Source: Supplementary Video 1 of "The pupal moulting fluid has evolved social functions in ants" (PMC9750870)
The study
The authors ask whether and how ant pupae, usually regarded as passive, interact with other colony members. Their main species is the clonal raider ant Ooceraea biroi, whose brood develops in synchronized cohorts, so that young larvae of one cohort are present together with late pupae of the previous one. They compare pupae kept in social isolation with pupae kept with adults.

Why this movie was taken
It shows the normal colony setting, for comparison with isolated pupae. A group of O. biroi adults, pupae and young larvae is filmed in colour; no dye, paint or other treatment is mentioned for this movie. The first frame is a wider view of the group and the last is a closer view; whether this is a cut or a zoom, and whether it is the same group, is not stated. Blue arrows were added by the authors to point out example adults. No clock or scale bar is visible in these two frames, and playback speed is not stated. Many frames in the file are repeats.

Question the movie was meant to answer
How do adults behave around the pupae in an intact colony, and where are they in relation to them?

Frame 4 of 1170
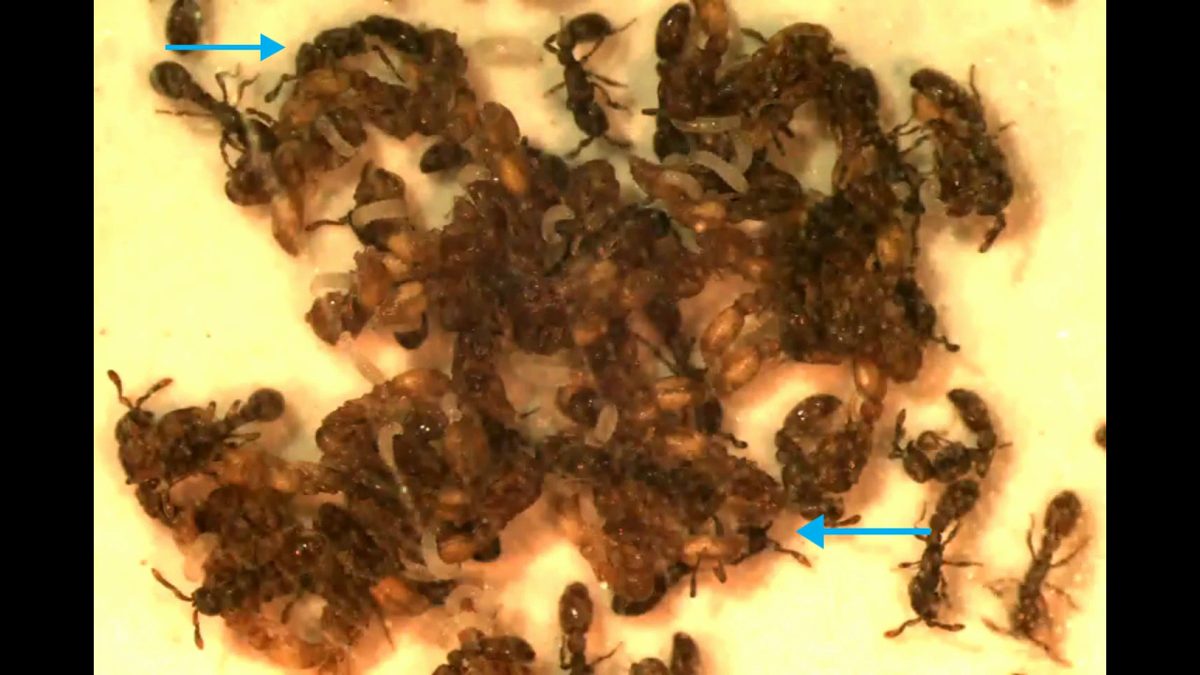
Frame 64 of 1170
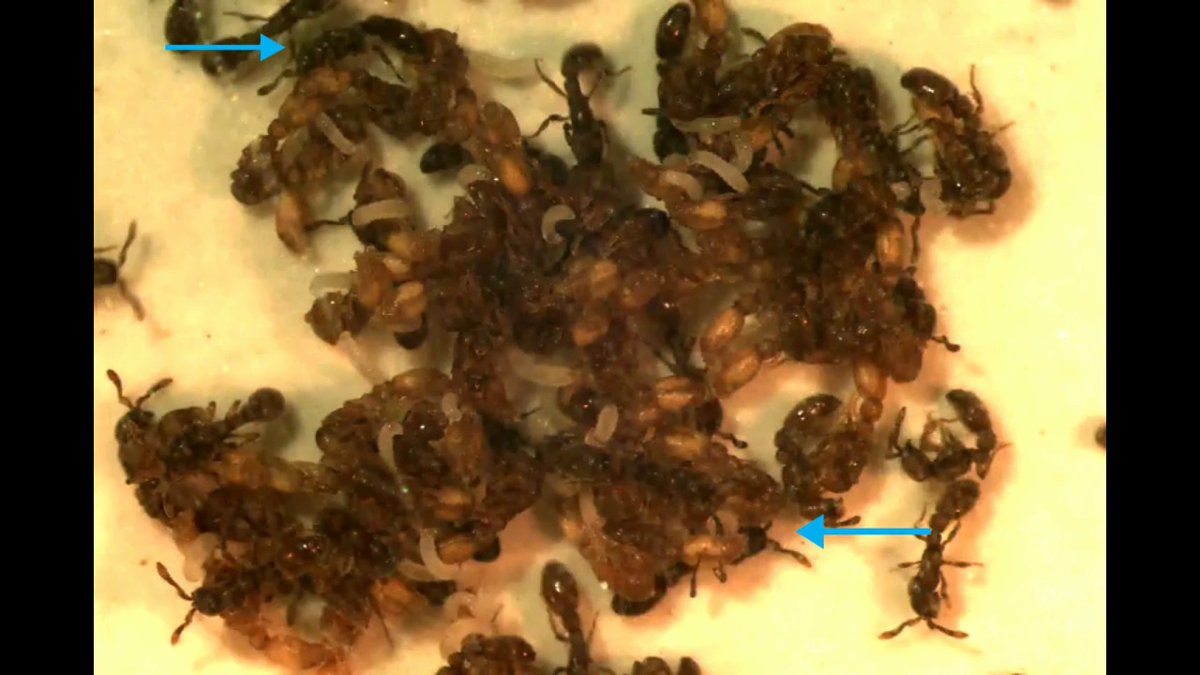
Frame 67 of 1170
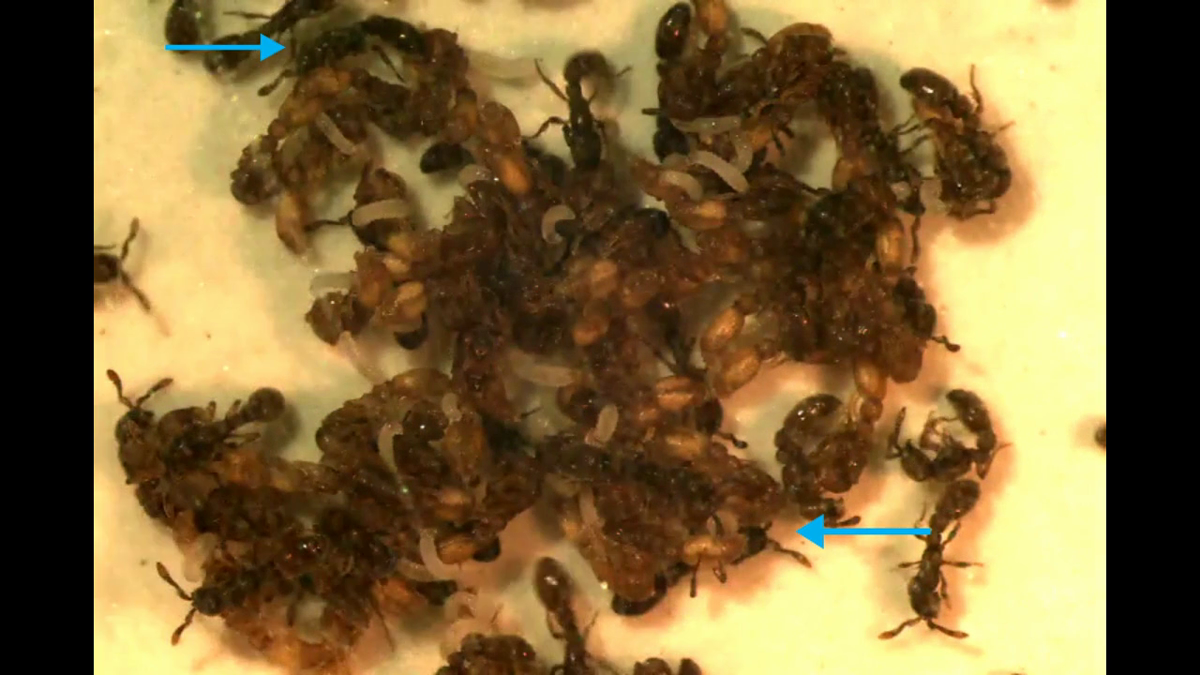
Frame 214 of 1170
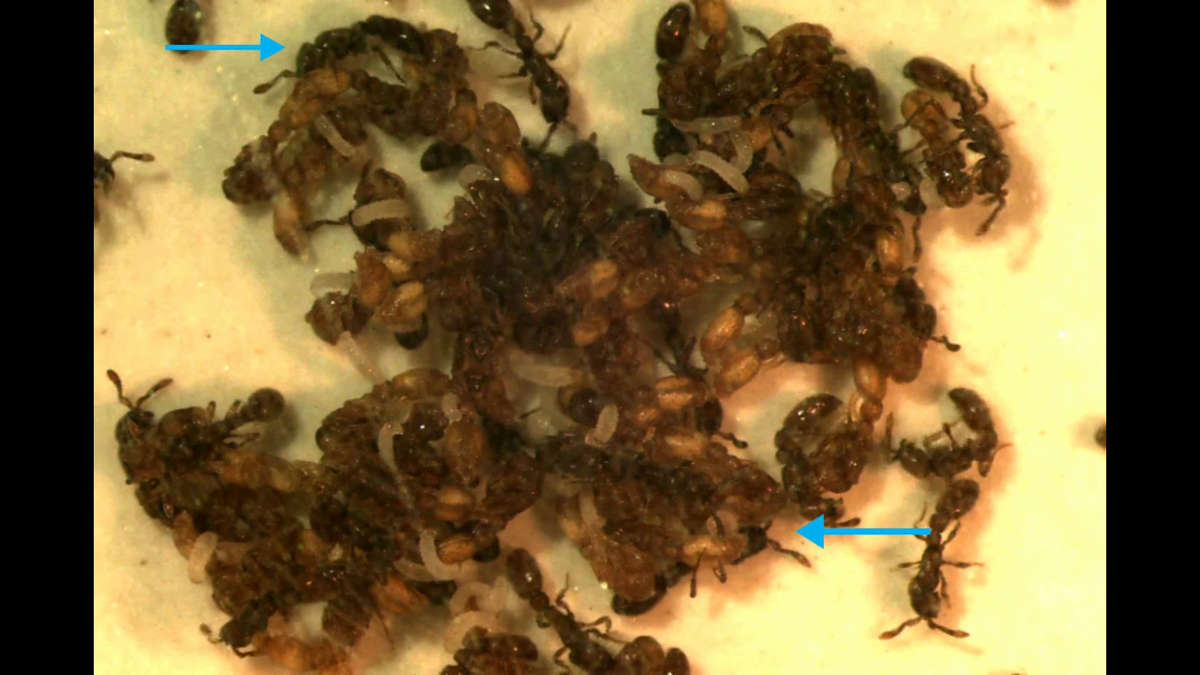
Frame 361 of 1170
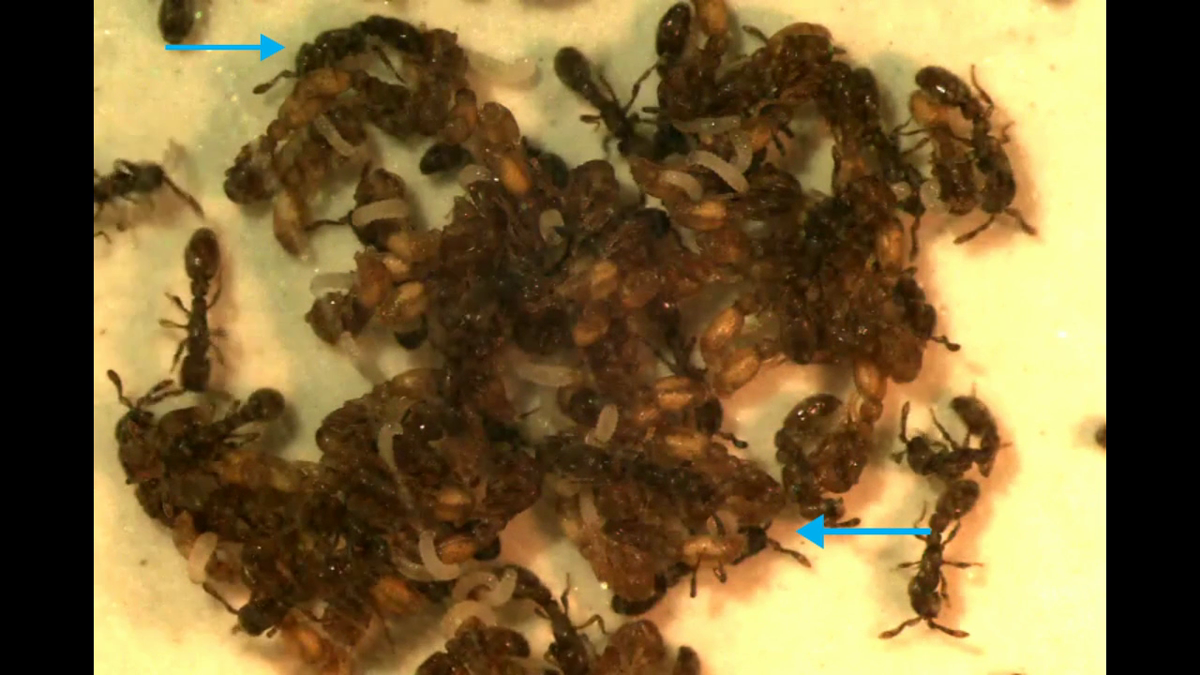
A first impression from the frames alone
Larvae are scattered among late pupae rather than gathered in a separate larval pile. Frames show pale slender larvae lying singly or in small sets on and between tan pupae in several piles, and most keep their places until the cut. Many ants sort brood by stage, so mixing the two cohorts is worth explaining. Larvae are legless, so workers probably placed them there (inference). One benefit could be access to something on the pupal surface, such as moulting fluid; neither placement nor feeding is seen. Simple crowding is the main alternative.

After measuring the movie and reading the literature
Young ant larvae lie spread over old pupae
In one filmed clonal raider ant group the young larvae lie singly or in small sets among the older pupae instead of in a pile of their own, and the same paper already explains why: workers put young larvae on pupae, where they drink the pupal moulting fluid.

The layout is real, in the one group filmed. I marked 22 clear larvae in the wide view. They span most of the brood mass and fall into 16 groups, the largest with only 4, so there is no separate larval pile. By eye 16 of 22 are in the same place at frames 5, 391 and 791, so 'most keep their places' holds.

Several results limit this. The larvae are closer together than random points in the mass (68.5 against about 90 px, p 0.02-0.03). At least 5 of 22 lie mainly over floor at pile edges. All are near the mass, but so is about 80% of the field, and a colour test for pupal contact was not significant and failed its control. My first persistence measure was weak, because a patch on a shifting adult also stayed high. This movie therefore cannot separate placement on pupae from crowding, and it shows neither placement nor feeding.

Other movies help only partly. Video 4 opens on the same group, so that is no repeat, though its close-ups show larvae pressed to pupae. Video 6 shows small larvae on pupae in two other species. In Video 5 I could not resolve the act of placing, even at finer steps.

The reader's guess is the paper's conclusion. Young larvae in colonies are said to be usually attached to pupae. Figure 3 plots, in 8 colonies per treatment, almost all larvae on pupae until eclosion, and a strong preference for pupae over prey; it also shows pupal dye in a larval gut and better growth and survival with pupae. Extended Data Figure 6 gives the contrast: larvae spread over pupae when pupae are there, often tight clusters when only prey is. The Supplementary Discussion says adults pile up pupae and place new larvae on secreting ones for access to fluid. Inert dummies and young pupae as targets were not found in the passages I read.

Sorting by stage is not universal in ants either: Temnothorax sorts in rings, but Pheidole rhea clumps young larvae with pupae. 

Verdict: observation confirmed with narrowing; interpretation supported by the paper's experiments, not by this movie; already in the source paper. What is left is a count of one video and a mild clumping that is probably uneven visibility.

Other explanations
1) Crowding: larvae touch pupae because everything is in one mass. For: chance proximity is 79-82% here, the colour test is not significant, and at least 5 of 22 larvae lie mainly over floor. Against: choice colonies and the clusters seen without pupae. As main cause 0.05. 
2) No sorting by stage in this species. Against: young larvae go on pupae, later instars on prey. 0.02. 
3) Larvae hatched there from eggs laid among pupae, or crawled. Limited mobility is stated by the authors; one larva (#5) changes its curl but stays in place. The supplement notes that eggs are present when larvae hatch, so young larvae might also eat eggs. 0.01. 
Artefact: excluded for the layout; larvae are resolved in single frames and medians.

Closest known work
PMC9750870 (opened, source): nearest; same species, same stages, same layout, with choice tests and function. Nothing is left as new beyond a count of one unquantified video. 
PMC13094243 (opened, passages): added pupae mainly benefit pharaoh ant larvae; survival and development, not position. 
PMC3404993 (opened, passages): Temnothorax sorts brood in rings; Pheidole rhea clumps young larvae and pupae at the chamber base while fourth instars hang from walls; so mixing of young larvae with pupae is not unique; no feeding on pupae. 
PMC3854126 (abstract only, not opened): sanitary care of pupae.

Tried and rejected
Proximity to the mass as preference: chance already 79-82%. First mask (threshold 170) took in shadow and floor, redone at three thresholds. Tan density: not significant and control failed. Patch correlation for persistence: one adult control stayed high, replaced by crops at three times. Video 4 opening as an independent repeat: same group. Resolving placement in Video 5: tried at finer steps, carried larva not resolved. Close-up after frame 805: larvae among pupae too, group identity unknown. Literature searches gave nothing closer.

